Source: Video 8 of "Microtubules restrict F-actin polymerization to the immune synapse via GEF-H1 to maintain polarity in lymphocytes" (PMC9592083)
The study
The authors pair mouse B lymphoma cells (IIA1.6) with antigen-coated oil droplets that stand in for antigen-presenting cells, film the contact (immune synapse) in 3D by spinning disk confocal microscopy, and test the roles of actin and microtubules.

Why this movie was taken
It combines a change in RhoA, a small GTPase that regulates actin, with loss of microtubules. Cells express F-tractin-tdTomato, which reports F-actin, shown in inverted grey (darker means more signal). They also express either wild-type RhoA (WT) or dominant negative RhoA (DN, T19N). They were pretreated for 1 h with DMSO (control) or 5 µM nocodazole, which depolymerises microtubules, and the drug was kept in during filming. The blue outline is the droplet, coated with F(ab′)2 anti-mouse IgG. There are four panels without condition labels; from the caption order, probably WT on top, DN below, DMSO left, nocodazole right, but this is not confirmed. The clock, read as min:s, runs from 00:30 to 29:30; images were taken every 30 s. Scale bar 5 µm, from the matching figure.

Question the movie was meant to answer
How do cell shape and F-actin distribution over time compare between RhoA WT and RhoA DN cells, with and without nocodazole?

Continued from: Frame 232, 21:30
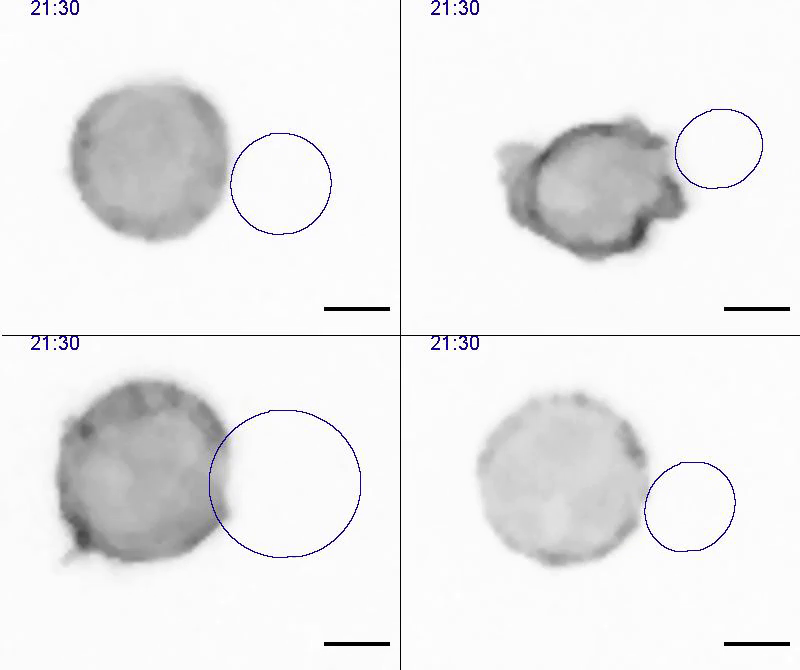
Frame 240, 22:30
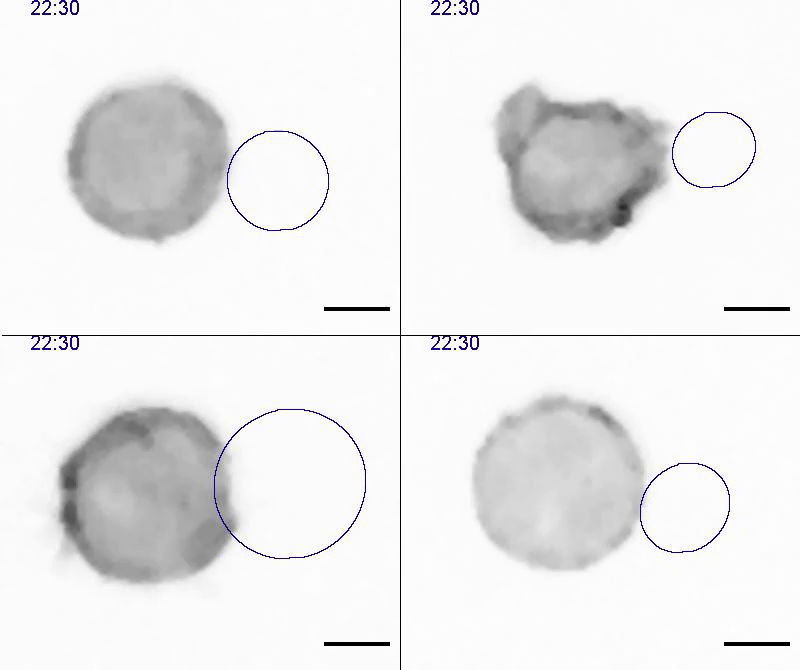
The WT nocodazole cell closes some blebs while opening others, so contraction moves around its cortex and no stable synapse forms. The bulge beside the droplet shrinks by 22:00 to a thin F-actin-rich strip as a paler bulge swells next to it. By 22:30 this side is a ragged, F-actin-poor taper pointing at the droplet. On the adjoining flank, a dense knob compacts into a small focus, as expected when myosin II contracts a rebuilt bleb cortex. The far-side lobe is slower: its lower part draws in while the rest persists as a rounded bulge. It also shifts around the cell, by either travelling along weakly attached cortex or rotating with the body.

The DN control's opposite cortex weakens at 22:00, then gains a dense F-actin band with fine processes by 22:30, so this recurring actin build-up still favours the side away from antigen. The DN nocodazole cell's patch stretches into an arc, then shortens to a focus farther from the contact. The WT control stays smooth and round.

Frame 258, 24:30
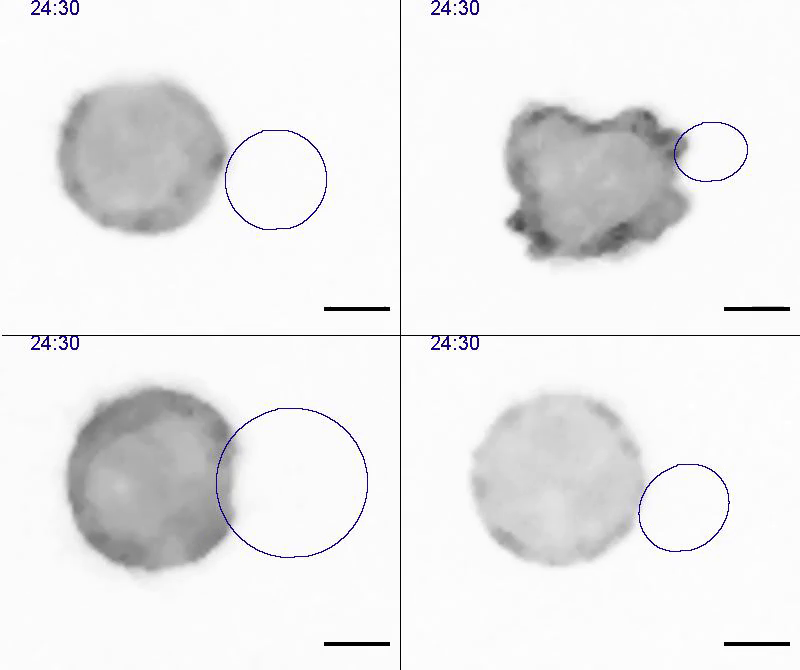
The WT nocodazole cell now blebs from most of its periphery, and one bleb becomes part of the cell body. By 23:00 F-actin rebuilds along its ragged droplet-facing side. A pale far-side bleb at 23:30 turns F-actin-dense by 24:00, then shrinks to a knob by 24:30, a fast closing cycle. The older far-side lobe instead broadens: the F-actin wall at its base largely disappears while F-actin outlines its outer edge, so the old cortex has probably disassembled and a new one formed under the displaced membrane. By 24:30 an F-actin-rich protrusion meets the droplet beside a paler lobe, although the droplet outline has narrowed from about 6 to 5 µm, which suggests a shift in depth, so renewed contact is uncertain.

The DN control loses its far-side F-actin band and processes, which recover only partly at 23:30, so that build-up was temporary too. The DN nocodazole cell shows only weak, scattered foci. The WT control briefly flattens at 23:30, re-rounds, and gains a small F-actin focus at its contact by 24:30.

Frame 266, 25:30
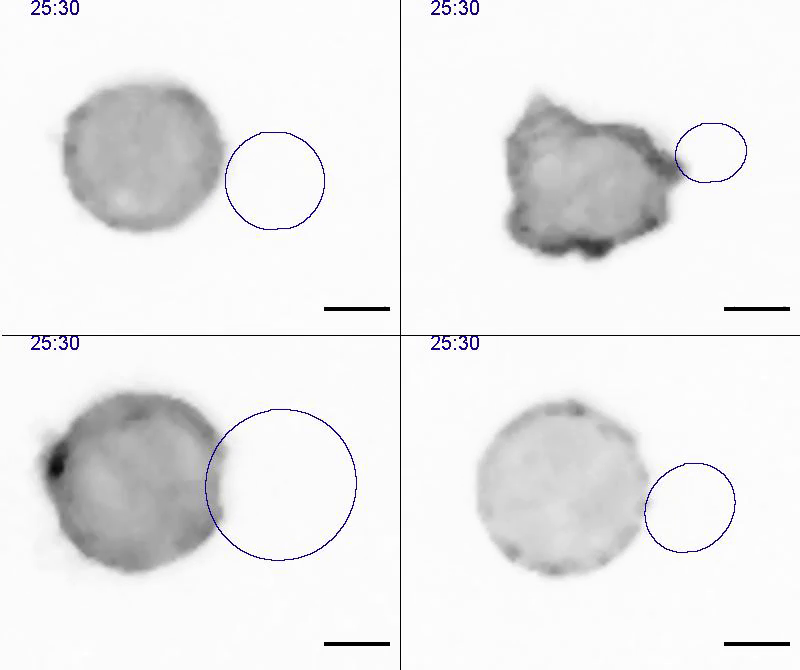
The DN control cell again builds F-actin away from antigen, this time in a sharp burst. Within the last 30 s, a dense focus forms at a small protrusion on the cortex opposite the droplet, with faint processes outside it, while the synaptic side stays weak. Cell and droplet shift together by about 1 µm toward the focus, as if attached. A local adhesion could be pulling them, though stage drift is possible. Such strong assembly likely uses Rac/Cdc42 and Arp2/3, or residual RhoA activity.

The WT nocodazole cell closes the pale lobe near its droplet: F-actin lines the lobe's edge by 25:00, then the lobe is drawn into the body. Far-side knobs flatten as a dense cortical band forms nearby, while another corner inflates into a pale peak. Its F-actin-rich protrusion keeps touching the droplet, making renewed contact more convincing.

The WT control loses its contact focus, and the DN nocodazole cell shows only small, scattered cortical foci.

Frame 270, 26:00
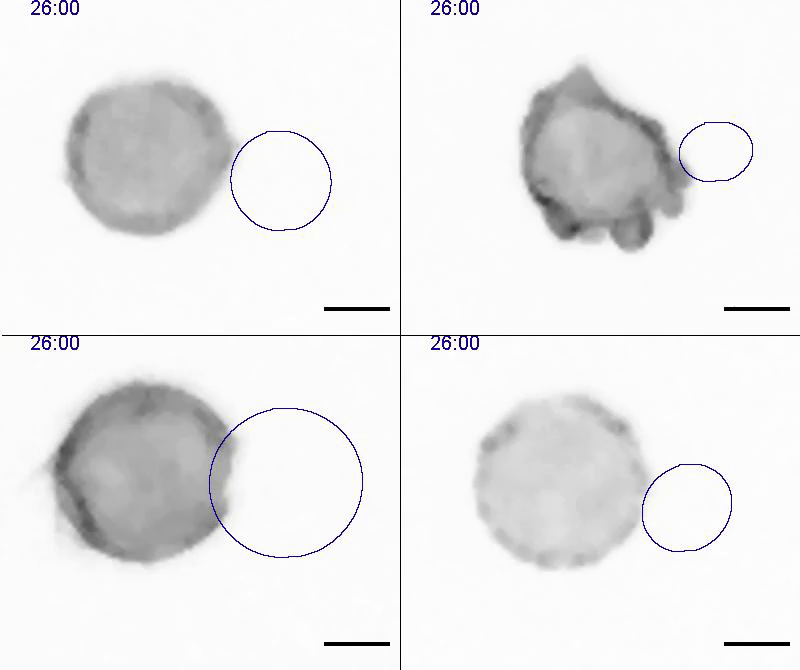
The WT nocodazole cell contracts its body and opens a new crop of blebs where its cortex had just been densest. The angular far side draws in and rounds up, while the thick F-actin band breaks into a dense knob, a rounded bleb with an F-actin shell and a paler bulge between them. Another pale lobe emerges next to the droplet contact. Strong contraction probably tore or detached this cortex and pushed cytoplasm out. F-actin already lines one bleb, so rebuilding starts within 30 s. The far peak stays pale outside a continuous F-actin cortex, which fits a bleb, and the droplet protrusion keeps its contact.

The DN control dismantles its sharp focus, leaving F-actin as a longer band along the same cortex, with fine processes outside it. Cell and droplet move back together by about half a micrometre or less, as if a brief pull relaxed, though drift would look the same.

The WT control forms a slight blunt point beside its droplet; the DN nocodazole cell shows only weak, shifting foci.

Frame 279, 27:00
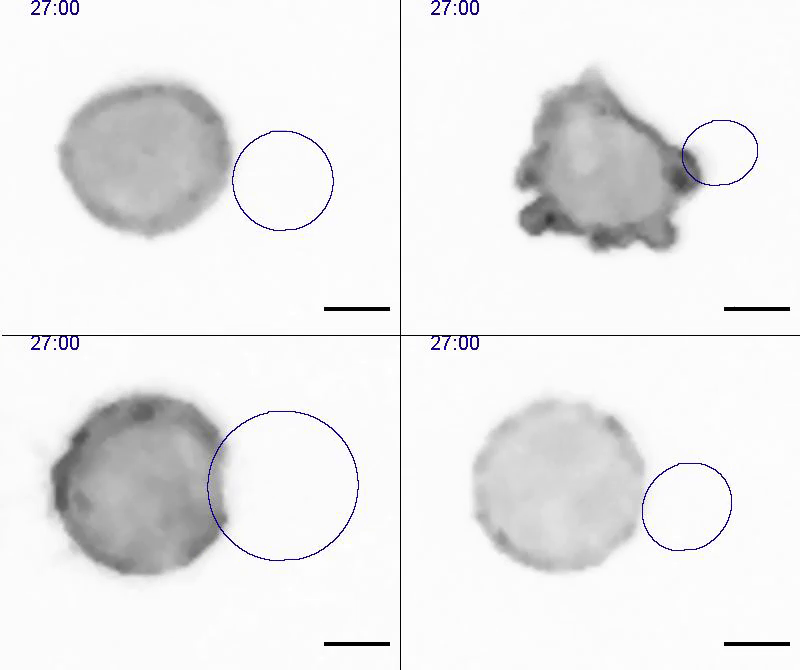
The WT nocodazole cell runs several bleb cycles almost in step, including one at the antigen contact. The shelled bleb on its far side compacts into a dense knob by 26:30, just as two pale blebs inflate on the adjoining flank. Both gain F-actin by 27:00, and one shrinks toward the body. At the droplet, a bulge with a dense base and paler tip becomes F-actin-rich throughout, while its overlap with the droplet reaches almost 4 µm². This follows the usual order of cortex rebuilding, so it need not be a synaptic actin response, although receptor signalling could add to it. The cortex between droplet and far peak changes from convex to straight and thin, as if pulled taut, probably by myosin II while both ends hold.

The DN control loses its far-side band by 26:30, then rebuilds F-actin there as patches by 27:00, another pulse away from antigen. The WT control's blunt point smooths out, and a brief F-actin focus appears at 26:30 on its side away from the droplet. The DN nocodazole cell remains round, with weak foci.

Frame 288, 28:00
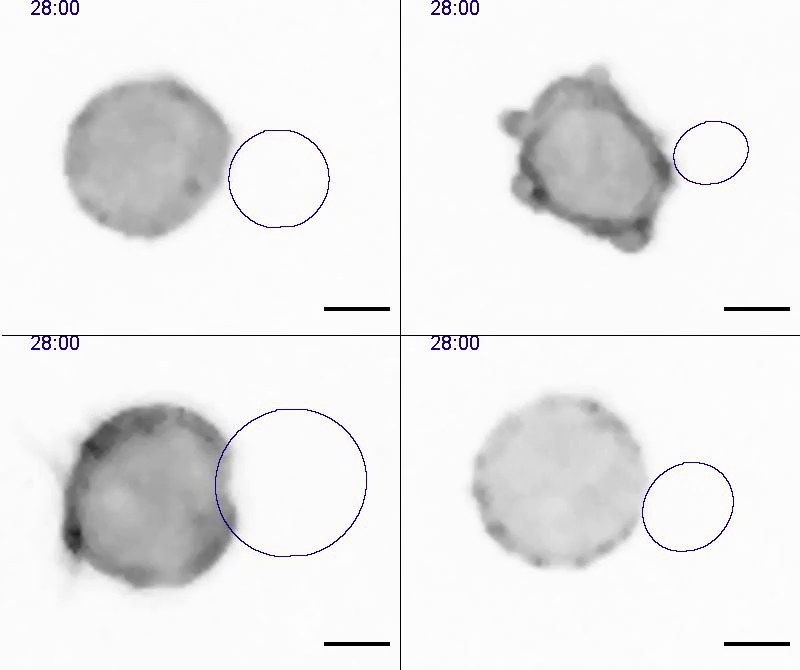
The WT nocodazole cell completes a nearly synchronous round of bleb closure, then opens another. By 27:30 its far-side blebs compact into dense knobs, and by 28:00 most of that F-actin lies in a thick, more continuous cortical band, probably still under myosin II tension. Pale, rounded blebs then emerge around it, two of them directly outside dense foci, as expected if membrane detaches or cortex tears where contraction is strongest. The contact bulge closes too, shrinking to a dense spot in the cortex and leaving little or no visible overlap with the droplet. This favours bleb retraction over a sustained synaptic response. The taut wall relaxes into a thicker, convex cortex.

The DN control builds a very dense far-side focus at 27:30, which shrinks as a neighbouring F-actin band strengthens. The droplet barely moves during this burst, then shifts away from it with the cell, weakening my earlier adhesion-pull idea. The WT control regains a blunt point near its droplet; the DN nocodazole cell keeps small, scattered foci.

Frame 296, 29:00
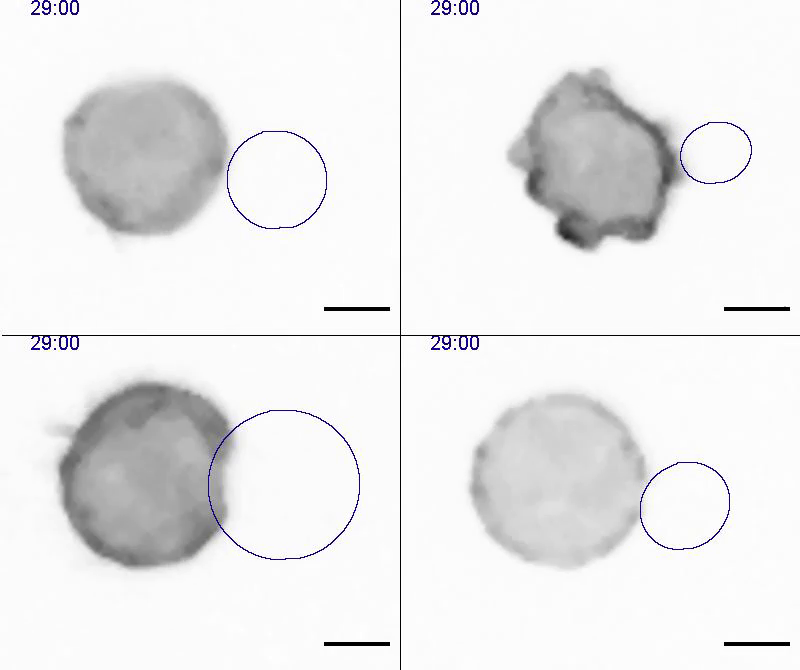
The WT nocodazole cell rebuilds cortex inside the blebs it has just opened, so its contractile cycle continues almost to the end of filming. A new far-side bleb is pale at 28:30 and densely filled with F-actin by 29:00, while its neighbour, pale at 28:00, fills and then compacts. Another far-side bleb is drawn in and a pale peak appears nearby. On the droplet-facing side, a small pale bulge at 28:30 is gone by 29:00, and the cortex there thickens into a dense band. Earlier walls like this dissolved within minutes, so it probably reflects contraction rather than a synapse.

The DN control disperses its dense far-side focus by 28:30, although a band and fine processes remain there. F-actin spreads more evenly around the cortex by 29:00, including the shoulder beside the droplet. The cell also slides nearly 2 µm along the droplet between 28:00 and 29:00, while the droplet barely follows, so their attachment isn't rigid.

The WT control loses its blunt point and shows a faint contact focus, but its denser F-actin patch lies away from the droplet; the DN nocodazole cell's scattered foci fade.

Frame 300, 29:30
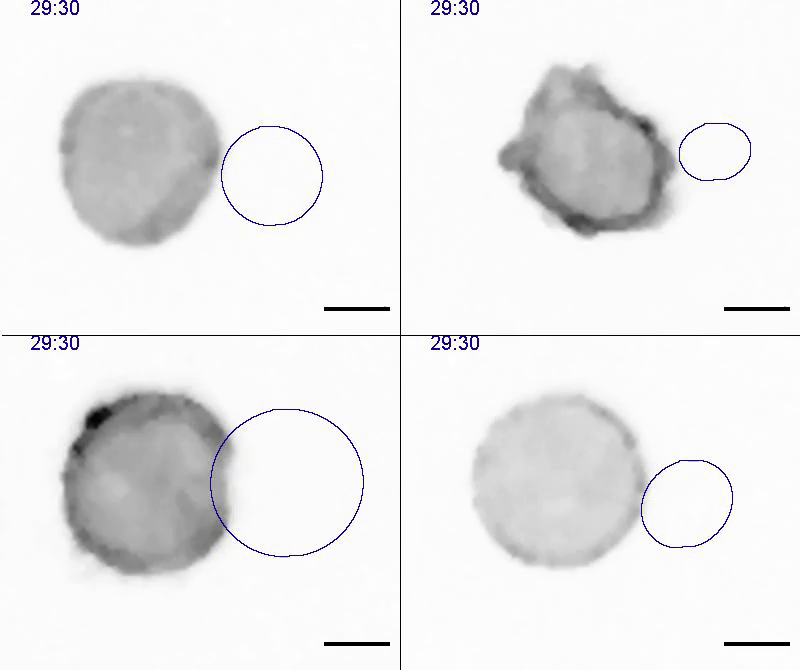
The WT nocodazole cell is still cycling in the last frame. The two dense knobs on its far side are drawn in within 30 s, leaving a nearly continuous F-actin band with one dense remnant, as expected when myosin II contracts rebuilt bleb cortex. The pale flank bleb fills with F-actin, the far peak widens while staying F-actin-poor, and faint membrane bulges beyond the new band. The droplet-facing wall breaks up into a small bulge and an off-contact focus, supporting contraction rather than a synapse.

The DN control's even F-actin was only a pause: a very dense focus flares on the cortex away from antigen, standing out even though this cell's overall reporter signal has risen about 60% since 00:30. DN RhoA thus doesn't prevent strong local polymerisation. The WT control keeps a faint contact focus and the DN nocodazole cell stays round and weak.

Of the two cells without microtubules, only the one with wild-type RhoA blebs throughout, so sustained blebbing appears to need RhoA activity, consistent with GEF-H1 release, though each condition is one cell.

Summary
B cell receptor binding to antigen normally directs actin toward the contact. RhoA sets cortical tension through formins and myosin II; in T cells, nocodazole activates it and causes ROCK-dependent blebbing [PMC2808253]. The opening card confirms the four conditions.

The WT nocodazole cell was already angular and blebbing at 00:30 and never settled. Pale blebs inflated, filled with F-actin and were drawn in, often within 30–90 s, through 29:30. Its contact changed just as often: an F-actin-poor lobe spread on the droplet by 13:00, retracted by 14:30, and gave way to an F-actin wall at 16:30 that was soon dismantled.

The WT control stopped blebbing by 02:00 and stayed nearly round. Its cytoplasm was denser on the synaptic side from about 06:00 until shortly before 20:00, but it built no lasting F-actin patch there.

The DN nocodazole cell stayed mostly round. Through 16:00 its densest cortical F-actin lay within 60° of the contact in 28 of 32 frames, in pulses that included a lamella at 08:00, gone by 09:30. Afterwards this bias fell to 9 of 27, about chance.

The DN control widened its overlap with the droplet until about 09:30, kept a synaptic rim or knob until about 20:30, and fired strong F-actin bursts away from antigen at 25:30, 27:30 and 29:30.

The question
Largely yes for shape, partly for F-actin. Losing microtubules makes the RhoA WT cell irregular (median circularity 0.70, against 0.87 in the WT control) and continuously blebbing, with F-actin in shifting bands around its periphery. The DN nocodazole cell is round (0.86), so RhoA activity appears necessary for nocodazole-induced blebbing. This fits GEF-H1 release, which the movie doesn't measure. In the first 16 min, F-actin near the contact was 1.6 times that on the opposite cortex in the DN nocodazole cell, but 0.9 times in the WT nocodazole cell. DN RhoA thus accompanies contact-focused actin without microtubules, though pulsed and temporary.

Companion movies show that the WT control here is atypical: the control cells I measured in Videos 6, 7 and 9 hold their densest F-actin at the droplet almost throughout. In Video 6 the nocodazole cell's F-actin lies away from it, as here. In Video 9 nocodazole plus a myosin II inhibitor gives a smooth cell whose F-actin still lies away from the droplet, so misplaced actin may need RhoA for more than contractility. One cell per condition, unequal droplets and single planes limit this. The DN control's signal also rises about 60%, more inside than at the rim, so its absolute F-actin level can't be compared over time.

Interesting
1. The DN control makes strong F-actin bursts away from antigen, often with fine processes. Rac/Cdc42 and Arp2/3 may act there, or RhoA may be incompletely inhibited. The bursts stand out against the rising background; their cause is uncertain. Test: image Rac, Cdc42 and RhoA biosensors, and inhibit Arp2/3 or formins.

2. The DN nocodazole cell's actin pulses favour the contact for 16 min, then lose that bias; one at 19:00 lies on the flank. An excitable actin network may be biased by receptor signalling that later fades. Confidence is moderate for the bias and low for the cause, because foci could cross the imaged plane. Test: analyse pulses in full 3D at faster sampling, with antigen-free droplets and a receptor signalling reporter.

3. The WT nocodazole cell's blebs sometimes close and reopen together (20:00–21:00, 27:30–28:00), and new blebs emerge beside dense F-actin. Shared pressure and local cortex rupture could link them. Confidence is moderate for the timing and low for the mechanism. Test: image myosin II and membrane at 1–2 s intervals, then ablate cortex locally or inhibit ROCK.

